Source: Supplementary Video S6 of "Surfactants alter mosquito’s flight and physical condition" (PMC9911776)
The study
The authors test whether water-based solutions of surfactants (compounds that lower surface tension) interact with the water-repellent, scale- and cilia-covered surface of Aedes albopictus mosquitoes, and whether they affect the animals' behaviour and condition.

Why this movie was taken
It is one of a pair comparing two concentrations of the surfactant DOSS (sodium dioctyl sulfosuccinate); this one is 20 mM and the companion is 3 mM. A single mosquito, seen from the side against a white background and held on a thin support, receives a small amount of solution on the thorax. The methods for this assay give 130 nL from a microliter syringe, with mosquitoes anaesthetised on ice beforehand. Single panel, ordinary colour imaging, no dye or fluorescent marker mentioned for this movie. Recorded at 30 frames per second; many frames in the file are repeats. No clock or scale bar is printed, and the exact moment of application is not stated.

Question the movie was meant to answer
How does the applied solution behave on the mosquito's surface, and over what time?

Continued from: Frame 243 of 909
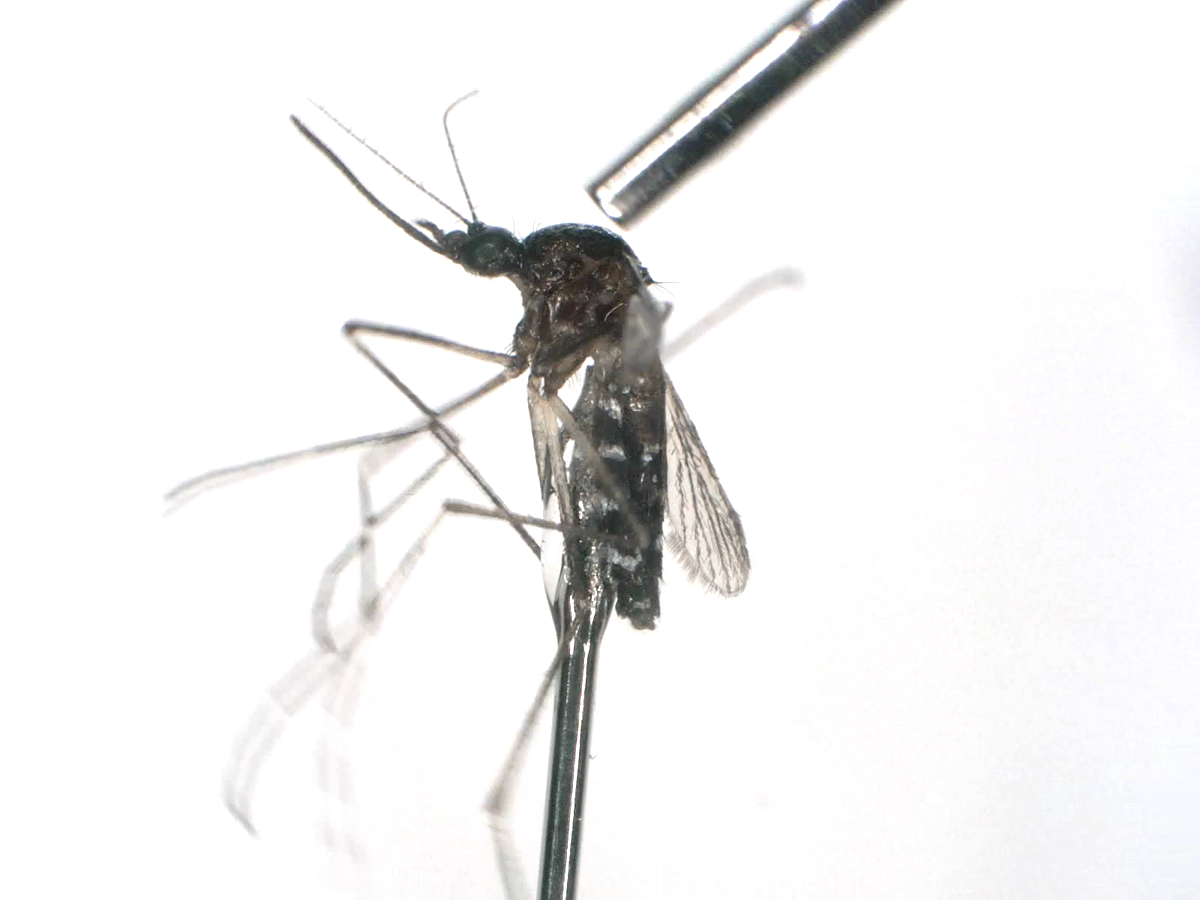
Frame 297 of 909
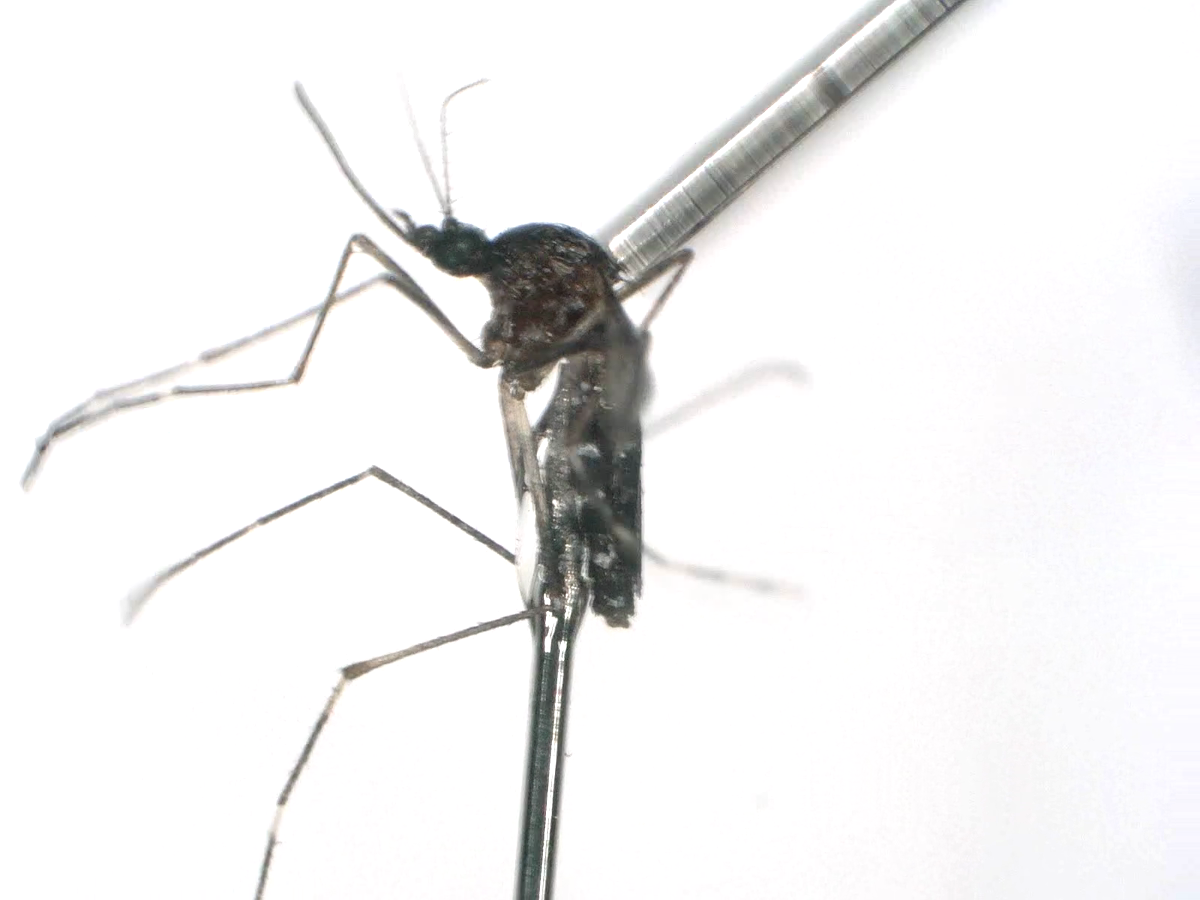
The mosquito receives more solution, and its second wing now collapses. A rounded drop hangs from the needle tip at about 8.7 s; from 8.8 to 9.0 s a waisted liquid neck joins it to the back of the thorax, and by 9.1 s the neck has gone as the needle comes back down. The drop probably passes into the film, because by 9.4 s the rear of the dorsum carries many rounded highlights, yet no bead remains. Between 9.2 and 9.4 s the far wing, until then flat and spread, narrows and closes against the back of the abdomen, where it stays. Muscle or a passing leg may have started this, but capillary pull from fresh liquid probably holds it. The near wing remains a wedge against its leg, so neither wing is free.

The leg activity after the last needle lift settled within about 0.3 s, weakening the suggestion of continuing irritation. The legs then held a crisp, nearly constant pose from about 8.4 to 9.0 s, even though the needle touched the back of the thorax. Contact therefore does not always evoke kicking; its force or the bristles reached may matter. By 9.3 s, renewed contact accompanies a leg thrown up past the needle, so motor function persists. The abdominal bands begin to dim after the wing closes, although overlap and softer focus contribute.

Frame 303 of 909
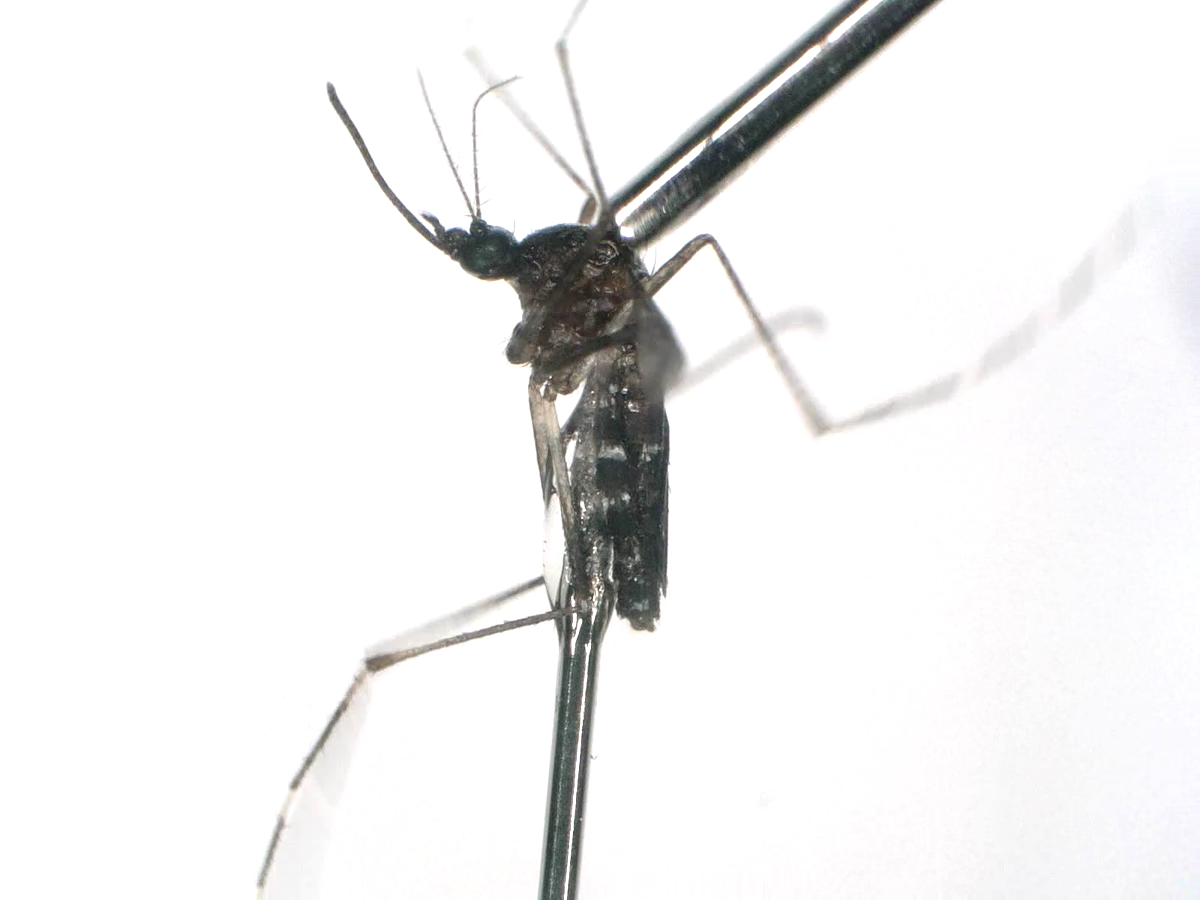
The mosquito launches a fast, coordinated leg response aimed at its back, showing that motor control still works about 4 s after its flank was wetted. Between 9.9 and 10.1 s, with the needle at the rear of the thorax, one foreleg folds past the head, then both forward-held legs are thrown up over the thorax to cross the needle tip. A leg behind the abdomen straightens and its tarsus swings outward, while a lower leg drops toward the support. This targeting favours touch-evoked kicking or wiping, though wetting may add to the stimulus. The body and support, pressed aside at the start, return to their resting place as the needle's push is released.

The thorax remains glossy without a bead, with shiny ridges near the contact site suggesting liquid there, although fine bristles still project. One band across the middle of the abdomen is crisp again, but the lower bands and the pale spots along its back edge, beside the closed far wing, stay dimmer than before the wing closed. Solution is therefore probably beginning to spread backward, perhaps carried along the wing.

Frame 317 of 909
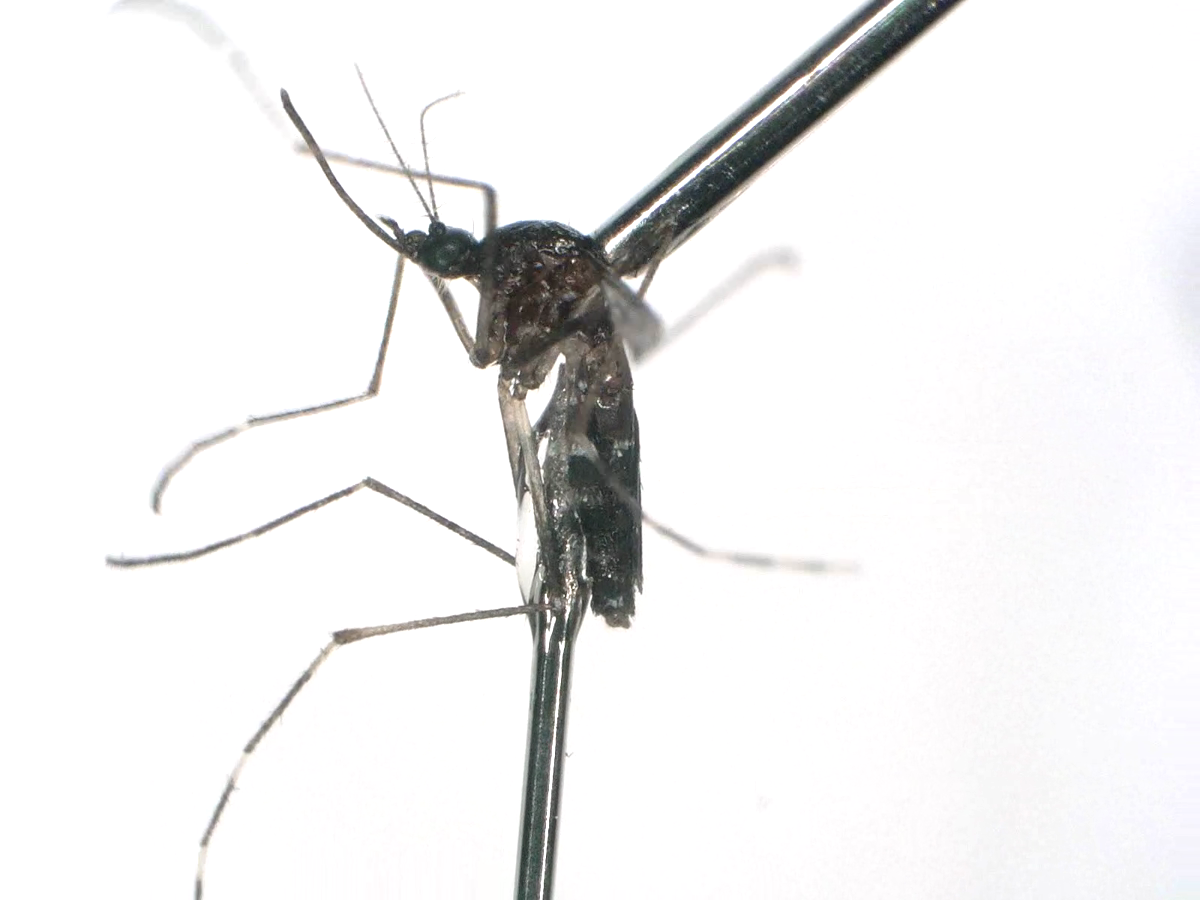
The mosquito completes its defensive sweep and recovers its leg posture while the wetted thorax still holds liquid as a film. The needle lifts clear by about 10.2 s with the forelegs still raised and a hind tarsus thrown outward. Within 0.1 s the forelegs return in front of the head and the hind leg folds back beside the abdomen. This brief carry-over and orderly return suggest coordinated motor control, with no visible weakness yet.

When the needle comes back to the rear of the thorax at about 10.4 s, most legs first hold their pose; one foreleg then flicks up and down and the hind leg draws in near the tip. The response again varies between contacts. The final sideways shift of body and support is probably a push from the needle.

No bead or liquid bridge is visible at this separation, and the thorax stays glossy. The lower abdominal bands and the pale spots along the back edge remain faint even in sharp frames with no leg across them, so the fading is not just overlap: the film is probably moving slowly backward over the abdomen, while one mid-abdominal band stays crisp.

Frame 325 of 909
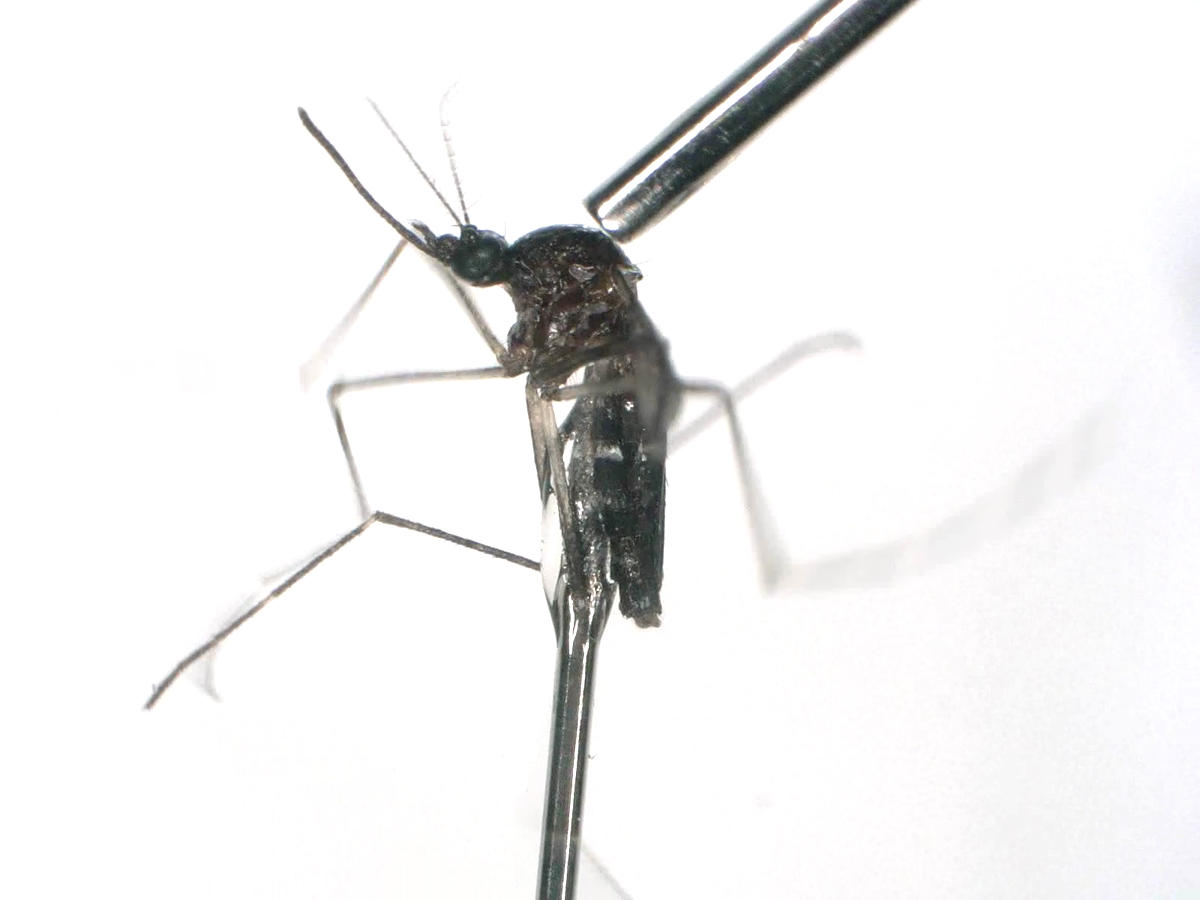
The mosquito is running another fast, multi-leg defensive cycle, so its leg motor circuits still work almost 5 s after its flank was wetted. As the needle eases off the rear of the thorax, the foreleg raised past the head swings down in front of the body within 0.1 s, and the trailing hind leg leaves its place behind the abdomen. By 10.8 s a leg is flung out behind, its tarsus blurred by speed. The sequence again fits touch-evoked kicking. Neither wing beats: the near one is still a wedge against its leg and the far one lies against the abdomen.

The body and support move back toward the needle side as pressure eases, supporting the idea that the needle had been pushing them.

The thorax stays glossy, so a thin film is still probable. A small shiny lump with bristles drawn into it has appeared at its rear, probably liquid held among the bristles by capillary force, while nearby fine bristles still project, suggesting incomplete matting. One pale mid-abdominal band is visible, but the others remain dimmed, so slow backward spread continues to look likely. The needle now nearly meets the top of the thorax, but no transfer is resolved.

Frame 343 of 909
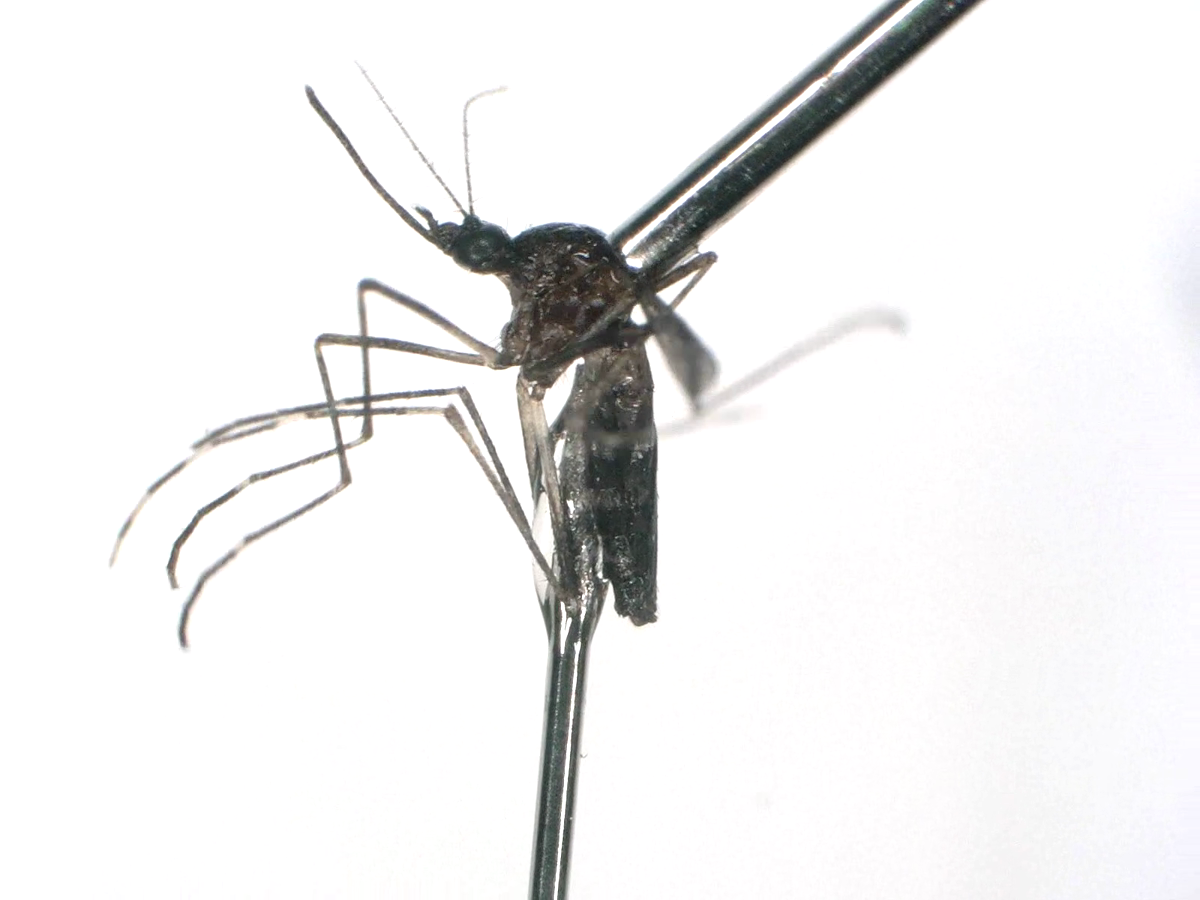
The mosquito completes another touch-evoked kick and recovery, with no loss of leg coordination apparent about 5 s after its flank was wetted. By 10.9 s the forelegs are thrown up over the thorax beside the needle tip, while another leg rises behind it and extends its tarsus past the needle. As the needle settles on the rear of the thorax, the forelegs swing back in front of the body within about 0.2 s and the lower legs sweep forward. The rear leg stays folded near the tip despite continued contact, so the kick is brief, not sustained.

The near wing swings away from the abdomen together with the near-side leg, whose tarsus still projects from its tip, and by 11.4 s the narrow, dark wedge stands clear of the body. That the two travel together fits a wet membrane stuck to the leg and moved by it; no flight beat is evident.

The thorax remains reddish-brown and glossy without a bead. Small highlights beside the needle suggest liquid at the contact, but fresh transfer is unproven. On the abdomen, the last crisp band fades toward the end, partly behind a blurred leg, while the lower bands are faint where nothing covers them, so the film has probably spread over much of the abdomen.

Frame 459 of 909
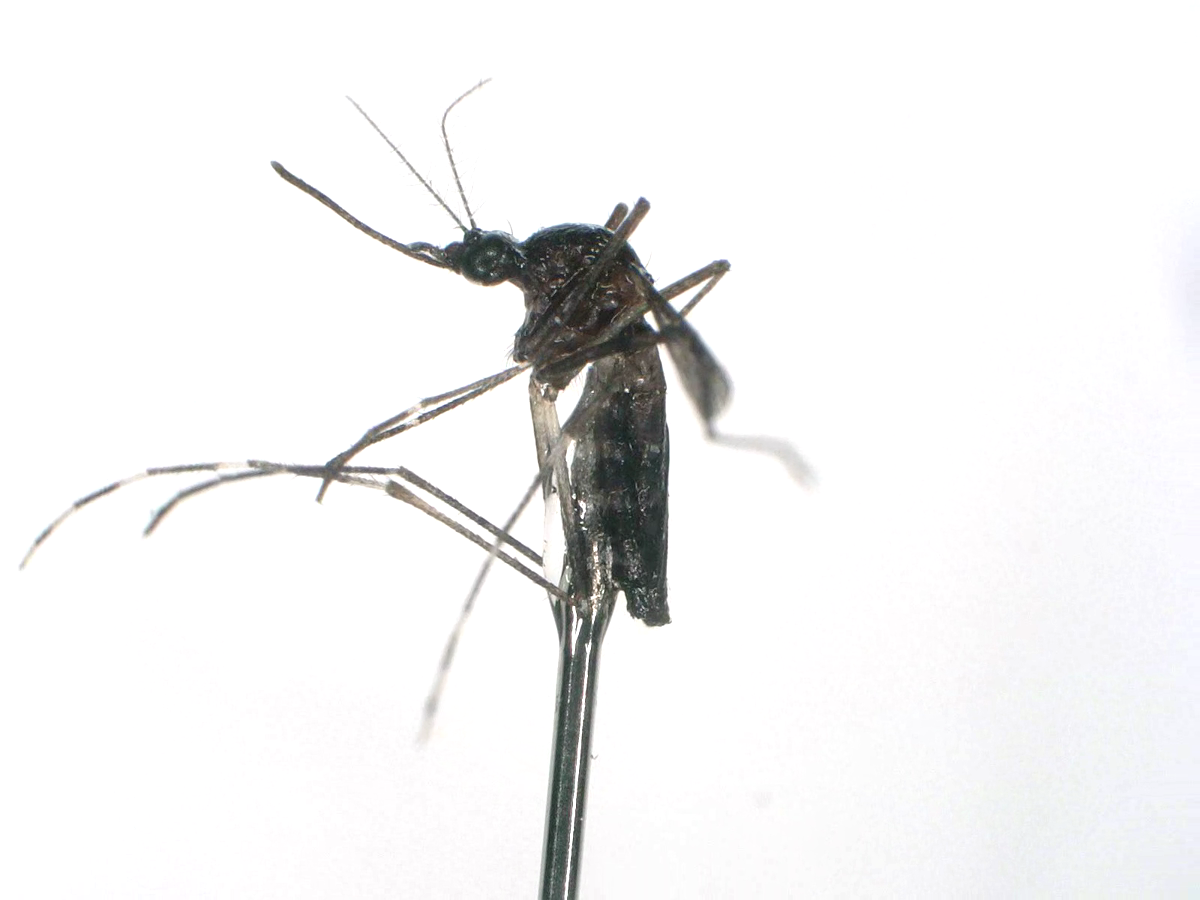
The mosquito finishes its defensive bout as the needle departs, then becomes quiet with its thorax and now its abdomen coated by a glossy film. During repeated contacts to about 13.9 s, the forelegs bend up past the head and over the tip, and a hind leg swings out behind. The needle lifts briefly near 12.5 s, trailing a short liquid neck and then showing a rounded drop at its tip; the legs hold almost still, then move again after it returns. It leaves at about 13.9 s, while a foreleg still crosses its tip and glistening liquid joins needle, leg and thorax; no bead remains. By 14.6 s the legs are drawn in, their upper segments angled over the thorax, and they barely change through 15.3 s, apart from one lower leg. This supports touch as the main trigger, though fatigue or an early surfactant effect could also contribute.

The near wing and the near-side leg are raised together at about 12 s, held beside the needle, and lowered together by 13.5 s, strong evidence that the membrane is stuck to the leg. The wedge persists without the needle, so pushing does not explain it. The abdomen is shiny and its white bands have lost about two thirds of their contrast since baseline, while some tarsal bands stay bright, so the film has probably spread backward.

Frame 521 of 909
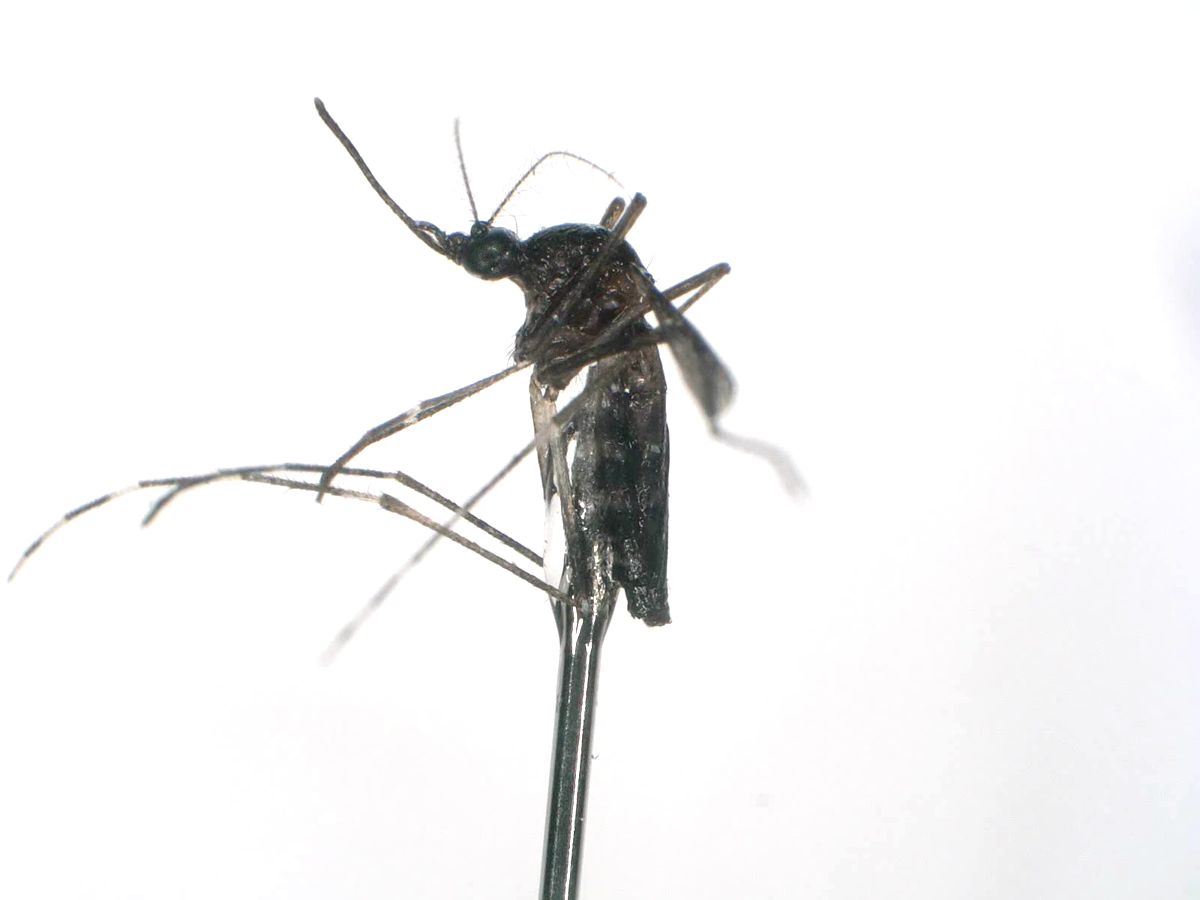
The mosquito is quiet but not paralysed: with the needle gone, it repositions its head appendages while most of its legs stay nearly fixed. From 15.3 to 16.0 s the antennae swing first forward, then back over the head, one arching toward the thorax. The proboscis dips slightly, then from about 16.3 to 17.0 s rises steeply before starting to settle. Because the antennae move first, while the body stays in place, separate muscle-driven movements are likelier than passive recoil. One lower leg also swings away from the body, mostly around 15.6 to 16.0 s, then almost stops.

These slow, untriggered movements could be postural adjustment or a response to wetting around the head. The two forelegs, separated by a narrow gap at 15.3 s, now lie against each other, which could be capillary closure between wet legs or a small turn. The sustained leg posture fits the absence of touch, but early weakening or adhesion of wet legs remains possible.

The film on the thorax stays glossy and beadless, and the near wing remains a narrow wedge against its leg without the needle, which fits capillary binding. The muted abdominal bands show no further spread.

